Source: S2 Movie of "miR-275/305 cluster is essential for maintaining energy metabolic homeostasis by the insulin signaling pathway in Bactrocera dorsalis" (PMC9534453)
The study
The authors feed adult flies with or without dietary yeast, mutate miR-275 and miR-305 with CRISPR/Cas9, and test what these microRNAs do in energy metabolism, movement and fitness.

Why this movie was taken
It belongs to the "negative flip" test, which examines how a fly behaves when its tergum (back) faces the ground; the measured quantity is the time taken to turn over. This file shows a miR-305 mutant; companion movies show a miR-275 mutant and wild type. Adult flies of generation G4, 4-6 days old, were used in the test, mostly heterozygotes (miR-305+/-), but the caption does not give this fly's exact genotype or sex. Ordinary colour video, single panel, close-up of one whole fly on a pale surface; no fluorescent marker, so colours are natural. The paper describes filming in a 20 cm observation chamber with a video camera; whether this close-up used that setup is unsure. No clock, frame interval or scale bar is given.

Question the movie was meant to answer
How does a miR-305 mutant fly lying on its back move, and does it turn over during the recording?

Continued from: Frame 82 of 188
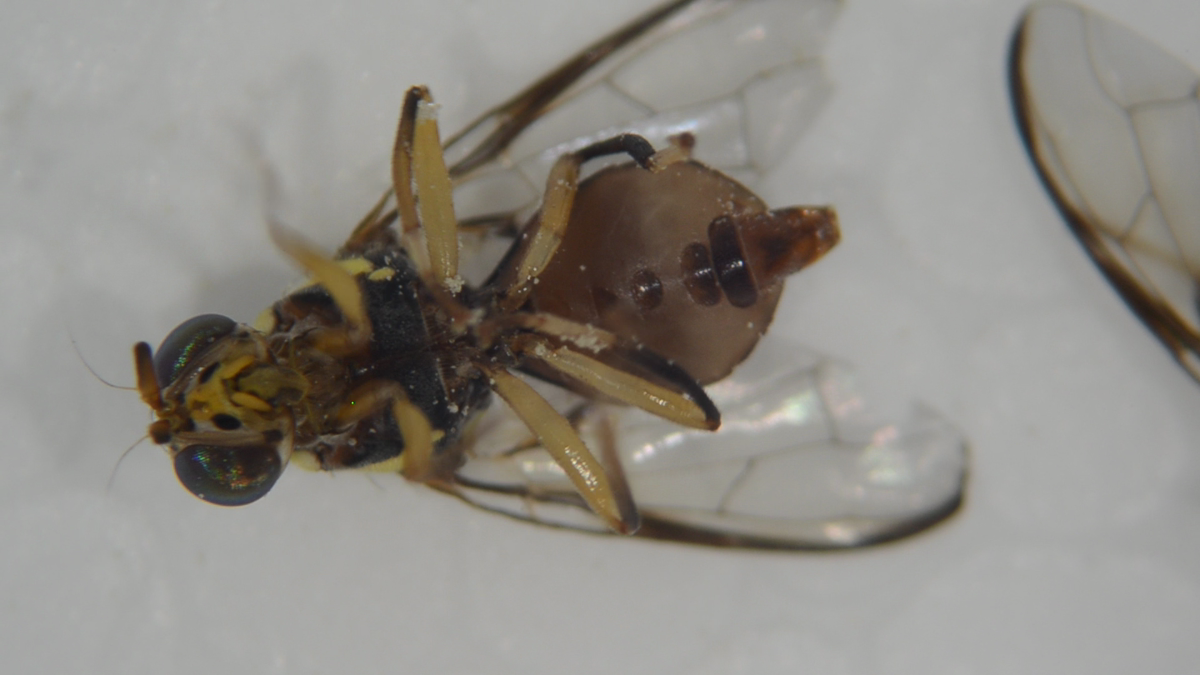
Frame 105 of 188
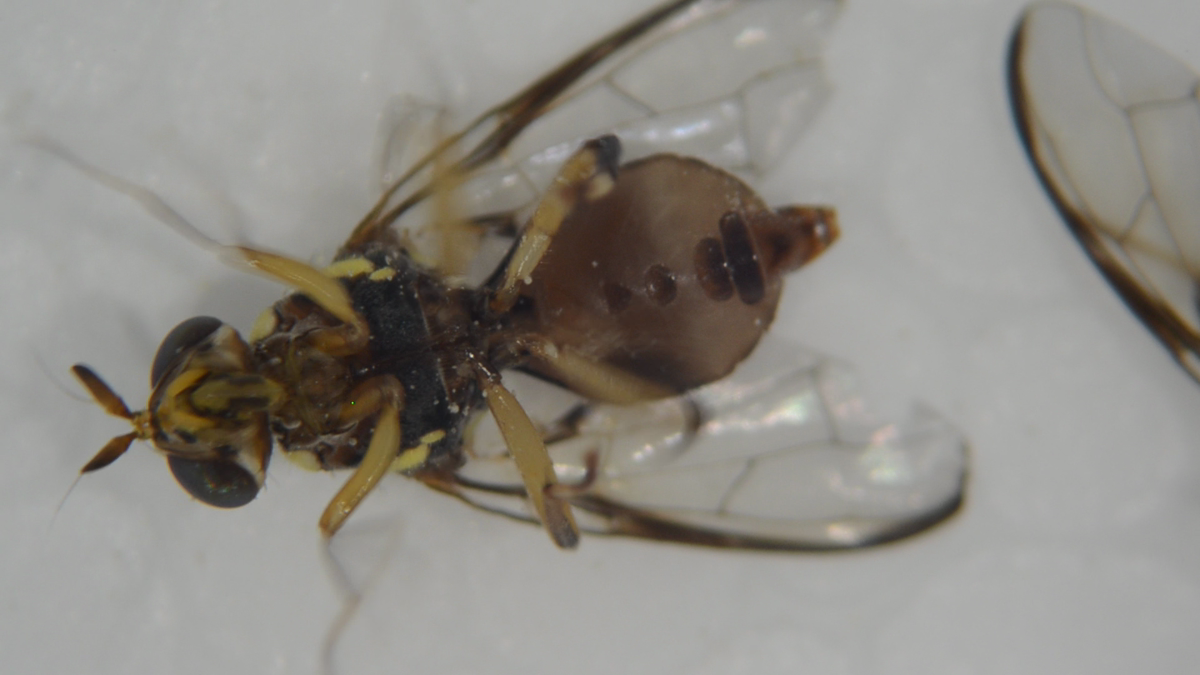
The fly first goes quiet and then bursts into whole-body effort. For about twenty frames her leg movement falls to roughly half its earlier level: the left middle leg stays folded, the right hind leg moves only its tibia and tarsus over the abdomen without one rearward kick, and the left hind leg gradually closes its tibia against the femur. The forelegs and right middle leg make only occasional sweeps. During the lull the right middle tibia, and later the right foreleg, reach across toward the right hind tarsus, which could be brief leg rubbing or simple crossing.

Then, within a few frames, both forelegs straighten outward together, the left middle and right hind legs swing fast enough to blur, and the head pitches back with the antennae spread. The last sternites begin to shift rearward and the ovipositor base to foreshorten, so the abdominal tip probably starts to bend toward the ground, as in the earlier arch. Descending signals from the brain may recruit leg, neck and abdominal muscles together.

The sudden return of power suggests the lull was a rest or a change of behaviour rather than exhaustion. She remains ventral side up with still wings, and a miR-305 effect cannot be isolated here.

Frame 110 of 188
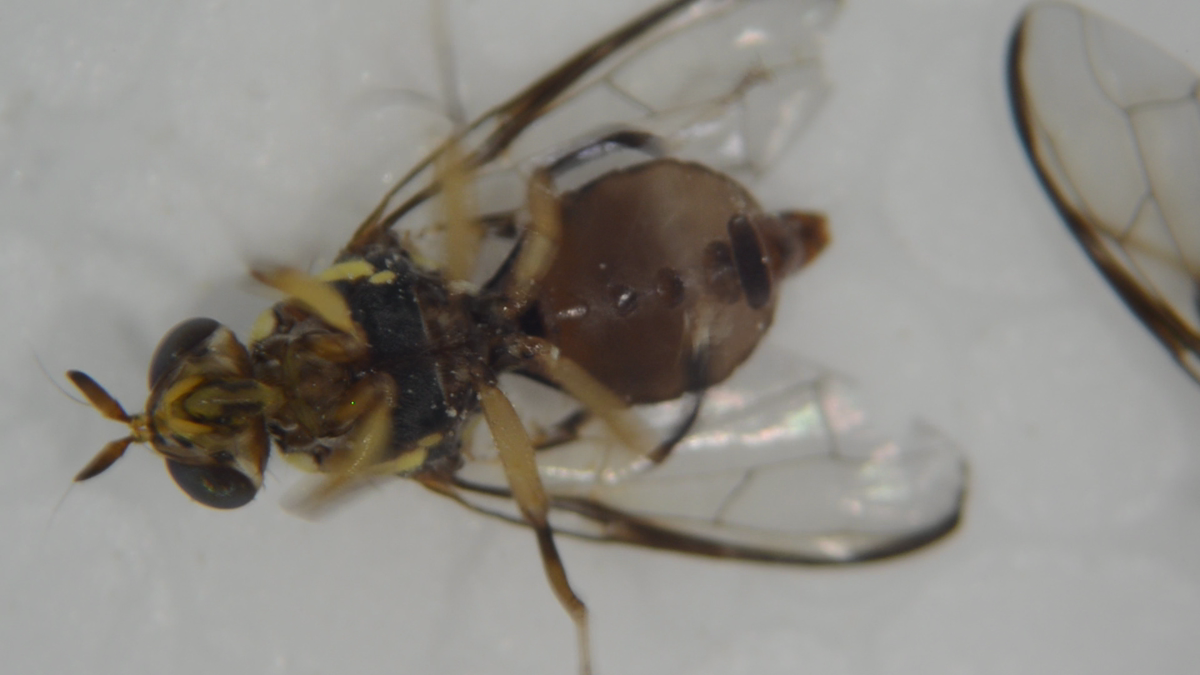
The fly arches hardest now, and her right wing moves for the first time. Her head stays pitched back, the last sternites slide rearward and the ovipositor base loses about a fifth of its apparent length, so most of the abdominal bend happens here. As this peaks, the right wing jumps outward by a few degrees and does not return, while the left wing stays put. She may have driven it with wing muscles, or the arching body and the right middle leg lying over it may have dragged it free of the surface; one shift without a stroke is not a wing beat.

All six legs keep working, each on its own timing. Her right hind leg swings off the abdomen, kicks rearward to full extension, then folds its tibia and tarsus back over the abdomen. The right middle tibia unfolds just after that kick begins and stays out, while the right foreleg folds and then starts another stroke. On the left, the foreleg is folded when the middle leg is straight, then reaches forward as the middle leg curls, and the sequence begins again after about four frames. The left hind tibia opens and holds arched.

The extended right middle leg could be bracing, but its contact is unclear. The thorax does not visibly roll, so she remains on her back.

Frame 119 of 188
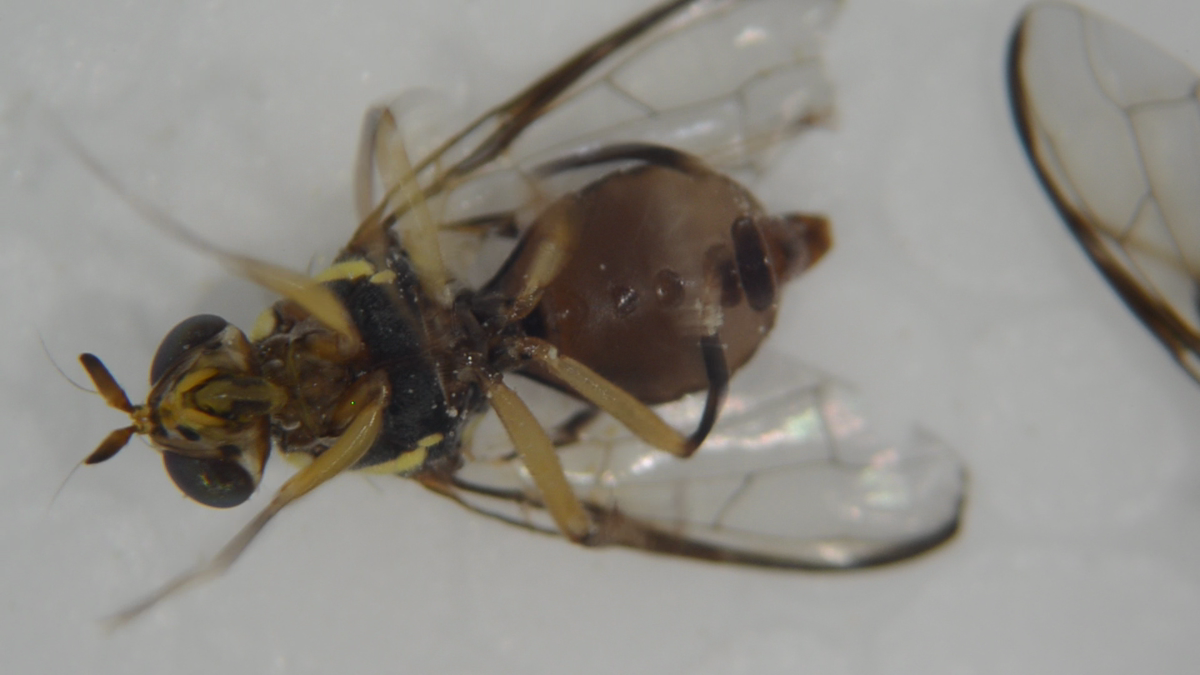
The fly holds her arch and keeps driving paired extensions across the body, but her legs still generate strokes rather than a roll. Her right hind leg kicks rearward twice, about five frames apart, and each time quickly folds its tibia and tarsus back over the abdomen. Both kicks come as the left foreleg reaches forward, but that foreleg reaches again about four frames after its second reach began, while the hind leg stays folded. This supports oscillators that are only loosely coupled, probably with slightly different rhythms, though fast strokes may be missed.

The right middle leg stays out through both kicks, its tarsus bending toward the end, then folds its tibia tightly. The body does not roll while it is out, so any bracing was ineffective, if the foot touched the ground at all; lift would be hard to see from this view. As that leg folds, the right wing settles slightly further out and then stops, which fits the leg having pressed on it. Finally both forelegs extend together and the left middle leg curls.

Her head stays back and her abdominal tip stays bent, so this arch lasts longer than the first. Kicks remain fast. The wings do not beat and she has not righted.

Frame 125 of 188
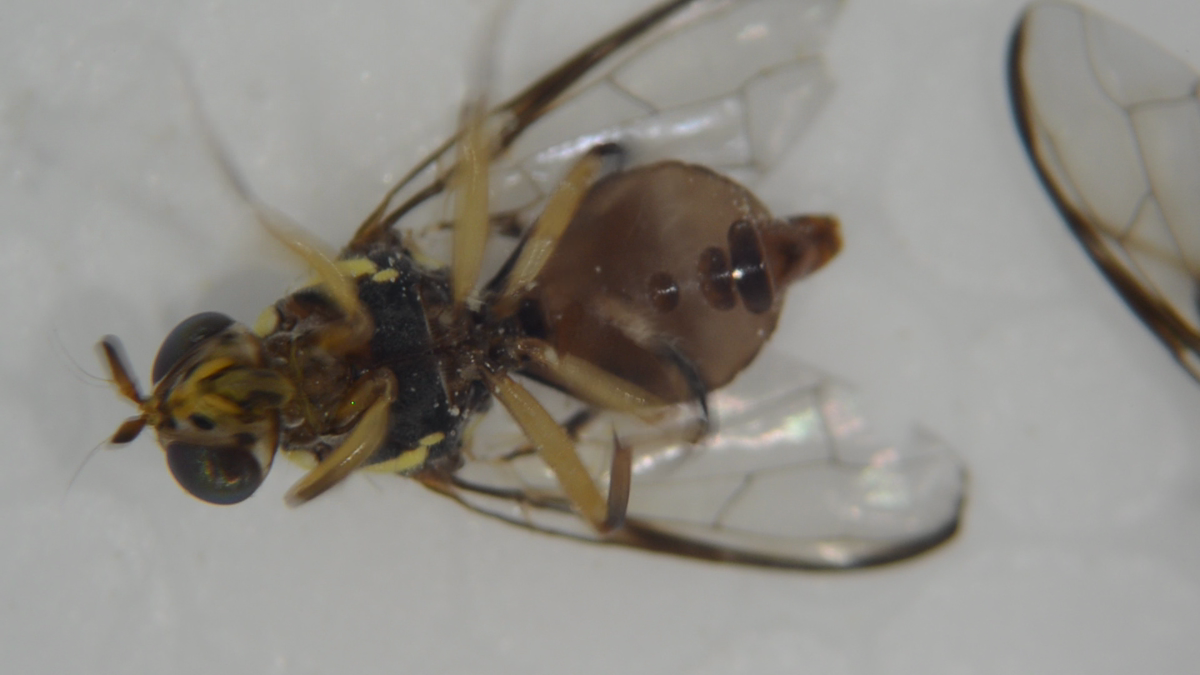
The fly begins to release her arch while shifting most of her drive to the left side. Her head starts to swing forward, bringing the face back toward the viewer, and the ovipositor base begins to lengthen again, so the long neck and abdominal effort is easing without having turned her.

The left middle leg curls, reaches outward, curls and reaches again over about four frames, and the left hind leg follows: its femur swings out with each reach, and its tibia arches beside the abdomen between them. The left foreleg folds again after only about three frames, so it starts out of phase with the middle leg and ends extended alongside it. That drift fits thoracic oscillators with slightly different rhythms, though fast strokes may be missed.

The right hind leg kicks rearward once, as the left foreleg and middle leg reach, then refolds over the abdomen. The right foreleg withdraws and stays flexed, while the right middle tibia partly opens and holds. Since these legs worked strongly moments ago, this is more likely a pause than failure. The right wing rests in its new position, neither wing beats, and the thorax does not roll.

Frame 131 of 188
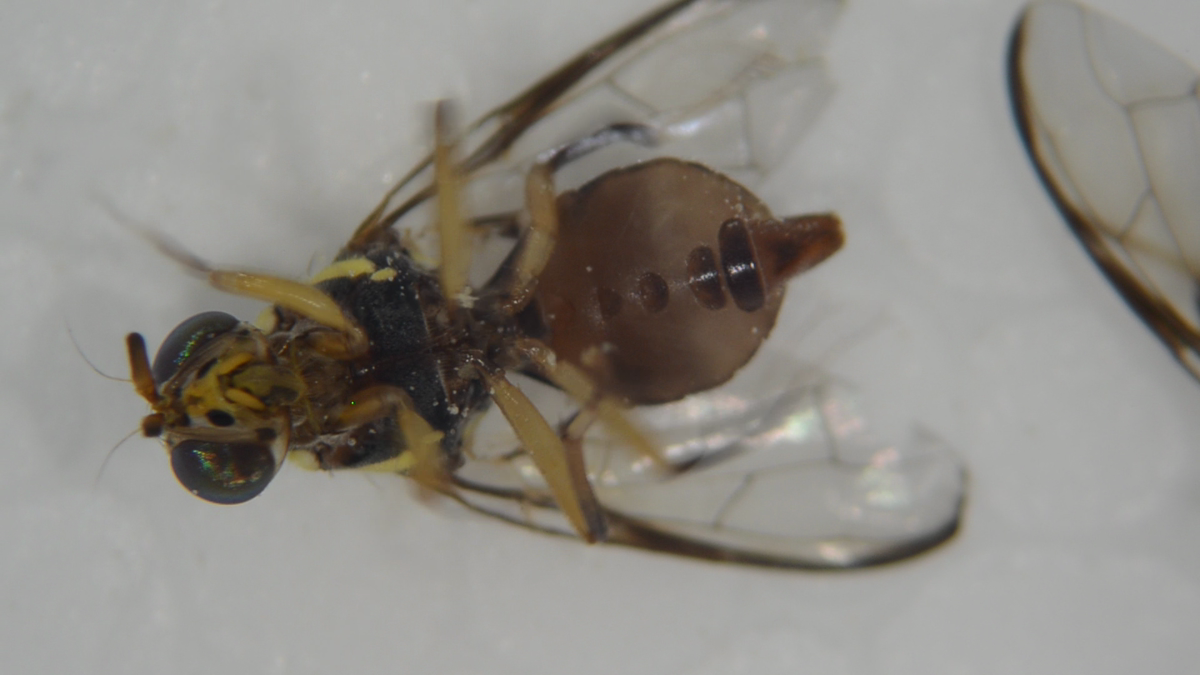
The fly's forelegs return to strict alternation, confirming that the flexed right foreleg in my last note was only pausing. The left one reaches past the head three times, about three frames apart, and each time it withdraws the right foreleg sweeps outward, then folds as the left reaches again. The left foreleg was already stroking every three to four frames before this, so the rhythm has not clearly quickened.

The right hind leg runs more slowly. It kicks rearward, folds its tibia back over the abdomen, holds briefly, then kicks again about five frames after the first. The left middle femur swings forward as its tibia folds, then returns outward, while the left hind leg stays mostly arched. The legs therefore still appear to have loosely coupled oscillators.

Her head finishes flexing forward and the ovipositor base regains its earlier apparent length, so the body arch is over; it lasted about twenty-five frames and gave no roll. The right middle tibia folds closer to its femur, the wings stay still and no tarsus visibly anchors. Fast alternation argues against exhaustion, without excluding weak force.

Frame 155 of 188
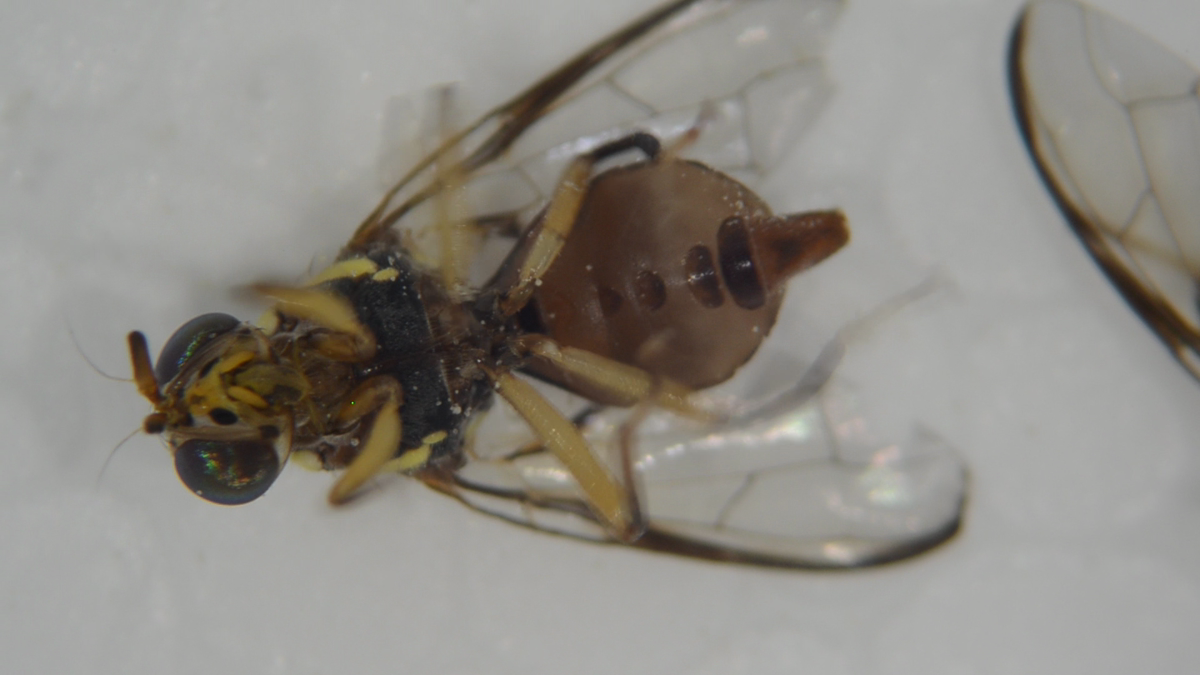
The fly's legs now settle into clearly different tempos. Her left foreleg still reaches about every four frames and her left middle leg straightens about every six, but her right hind leg slows: it kicks about six frames after its last kick, then waits about nine and about eight, where earlier kicks came four to five frames apart. Between kicks the tibia stays folded over the sternites. Slower kicking could be early fatigue, a change in thoracic drive, or more time spent with the tarsus held near the midline; the foreleg's steady pace argues against general exhaustion.

The forelegs lose the strict alternation of my last note. Twice both reach outward together, between stretches of alternation, and by the end both are folded, so thoracic circuits appear to couple these legs only transiently. The right hind femur, first angled outward, swings back along the abdomen. The right middle leg keeps its tibia folded for most of the interval, then makes one blurred outward sweep and returns further rearward, so that fold was again a pause rather than failure. The left hind femur tends to swing out during the middle leg's strokes, supporting the coupling noted earlier.

The thorax does not roll, the wings stay still, and no foot visibly anchors. Force is unmeasured and a miR-305 effect remains unproven.

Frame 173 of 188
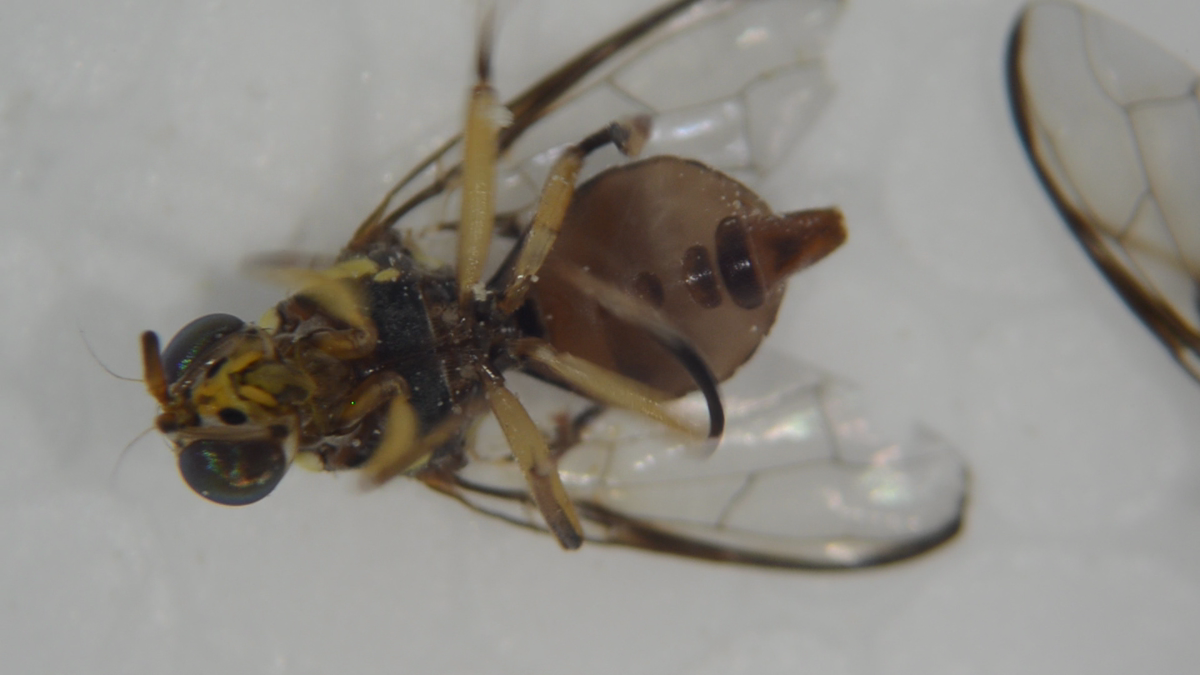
The fly is still searching with all six legs, but some of them work less often. The right hind leg makes only two outward kicks, seven to eight frames apart, and returns over the abdomen between them, so its slower pace persists. The right foreleg stays folded for the first half of the interval, while the right middle tarsus lies across the right hind leg for about eight frames; crossing legs could hold up some strokes, but contact is uncertain. The right middle femur then swings forward and clears.

The left foreleg keeps its fast rhythm of three to four frames and reaches out past the head about when the right foreleg finally sweeps outward. The right one then folds rearward while the left stays extended, so the forelegs pass from joint reaching to opposite phases, again without a fixed coupling. The left middle leg extends, folds its tibia so the tarsus reaches across the ventral midline, and later folds and extends again, still about six frames per cycle. The left hind tibia opens and refolds.

Fast strokes persist late in the recording, so drive has not failed, though the hind leg's slowing means fatigue cannot be dismissed. No foot gains lasting hold, the wings stay still and the thorax does not roll. She remains on her back.

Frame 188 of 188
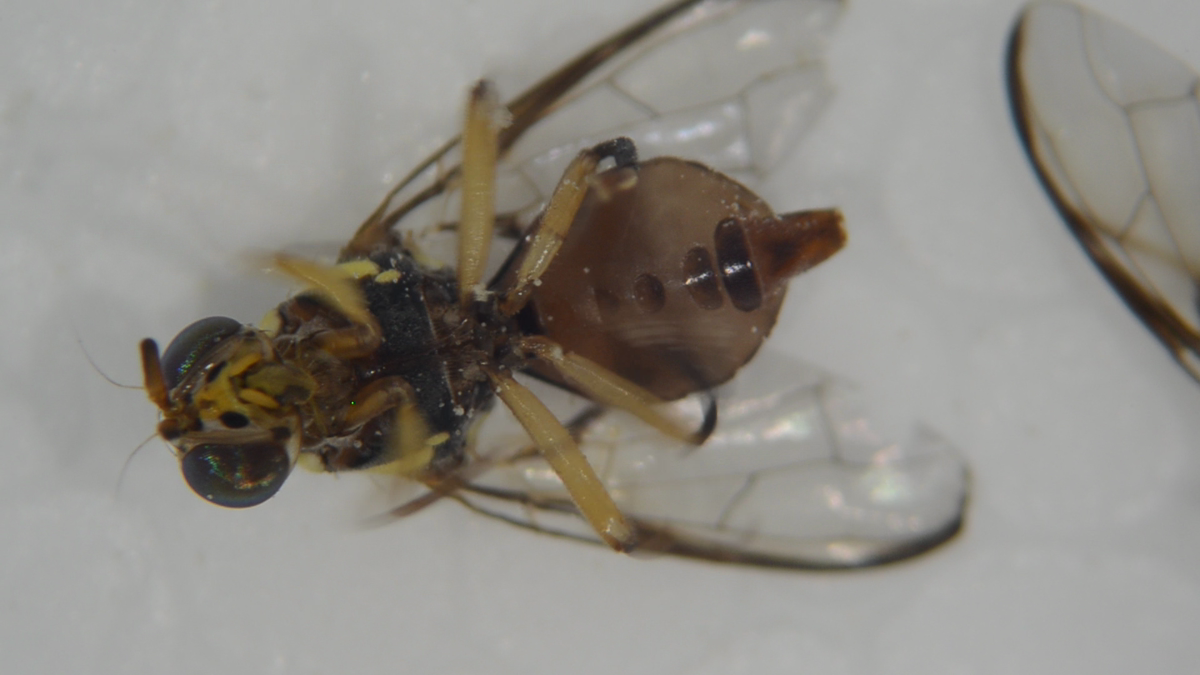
The fly ends the recording still on her back, her leg motor circuits still active, so failure to turn over here is not a loss of movement. The forelegs alternate once more: the left reaches past the head, then folds as the right straightens fully outward, then both fold before sweeping again. The left middle leg flexes, extends and refolds.

The right hind leg makes one smaller kick, refolds and holds its tarsus near the midline, and is only starting to open again about ten frames later. Gaps of seven to nine frames came before this one, so the slow pace now looks like a trend rather than a single pause; local fatigue, altered drive and crossed legs all remain possible. During that hold, the right foreleg tarsus reaches back across the right middle tarsus, much as it did in the lull before the great burst. The repeat suggests brief leg rubbing, though accidental crossing is not excluded.

The left hind leg mainly curls its tarsus, and the wings stay still. In Drosophila the turn depends on both hind legs coming forward to grip [PMC6710004], and no such paired grip is seen here. Poor leverage remains my leading guess, but weak force, abdominal bulk and impaired energy supply remain possible. Her righting time exceeds this recording; attributing that to miR-305 needs replicated wild-type comparisons.

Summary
Righting in flies depends on leg sensors, thoracic motor circuits and muscle force, which together must turn leg strokes into leverage against the ground; in Drosophila both hind legs come forward, grip and lift [PMC6710004]. This fly, probably female, drives her legs vigorously but never gains that leverage. By frame 9 her legs are sweeping, by frame 14 her right legs kick together, and through frame 55 her right hind leg kicks about every four to five frames. The left foreleg and hind leg join by frame 24 and the left middle tibia makes a full swing by frame 39, so no leg is permanently paralysed. Pairings between legs form and dissolve, probably because thoracic oscillators are only loosely coupled. Twice she also arches, with head back and abdominal tip probably bent: briefly around frames 50-61, and again from about 105 to 129. A lull from about 82 to 103, with leg movement roughly halved, precedes the second arch, during which her right wing jumps outward a few degrees and stays there. From about frame 137 the right hind leg kicks only about every eight frames, while the left foreleg still strokes about every four. Neither wing beats and she never rolls. Real durations are unknown because no frame interval is given.

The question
The fly moves all six legs repeatedly and quickly, with shifting coordination, and does not turn over. The movie answers this descriptive question clearly. Frames 1, 29, 82, 125 and 188 all show her sternites facing up, while blurred legs at 29, 125 and 188 show active strokes. Movement is therefore retained but does not produce righting. The movie only partly addresses the deficit: her righting time exceeds the clip by an unknown amount, and force and energy supply are unmeasured. The companion clips help little. The miR-275 mutant also stays on her back throughout. The wild-type clip shows flies darting through the field, mostly upright; one tumbles with moving wings, seems belly-up for a few frames and is upright soon after, but no wild-type fly is followed through a timed trial. Failure cannot be attributed to miR-305 without the fly's genotype, timed replicates and matched wild-type flies.

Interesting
1. Her wings never beat, but the right one shifts outward once, around frames 109-119, as she arches, and the left stays put. She may have recruited wing muscles weakly, or her body and middle leg may have dragged a wing lightly stuck to the surface. The shift is clear, its cause is not. A dry, non-stick surface, clipped wings and a flight test would separate these.

2. Her right hind leg's kicks come about half as often late in the movie, after an earlier lull from which it recovered, while her left foreleg keeps its pace. I am fairly sure of the slowing but not of its cause: local fatigue, altered drive or crossed legs would all fit. Leg tracking over longer, timed recordings in mutants, wild type and miR-305-rescued flies would test stamina against coordination, including whether the hind legs ever grip together.

3. Her abdomen is rounded, with small sternites set in translucent membrane. The miR-275 female and some wild-type flies also look round, so this is probably not special to miR-305. Food, fluid, gas or eggs could fill it and hinder rolling; mature eggs can be present from about day five [PMC3646606]. Dissection, weighing and righting tests in fed and starved flies of both genotypes would help.

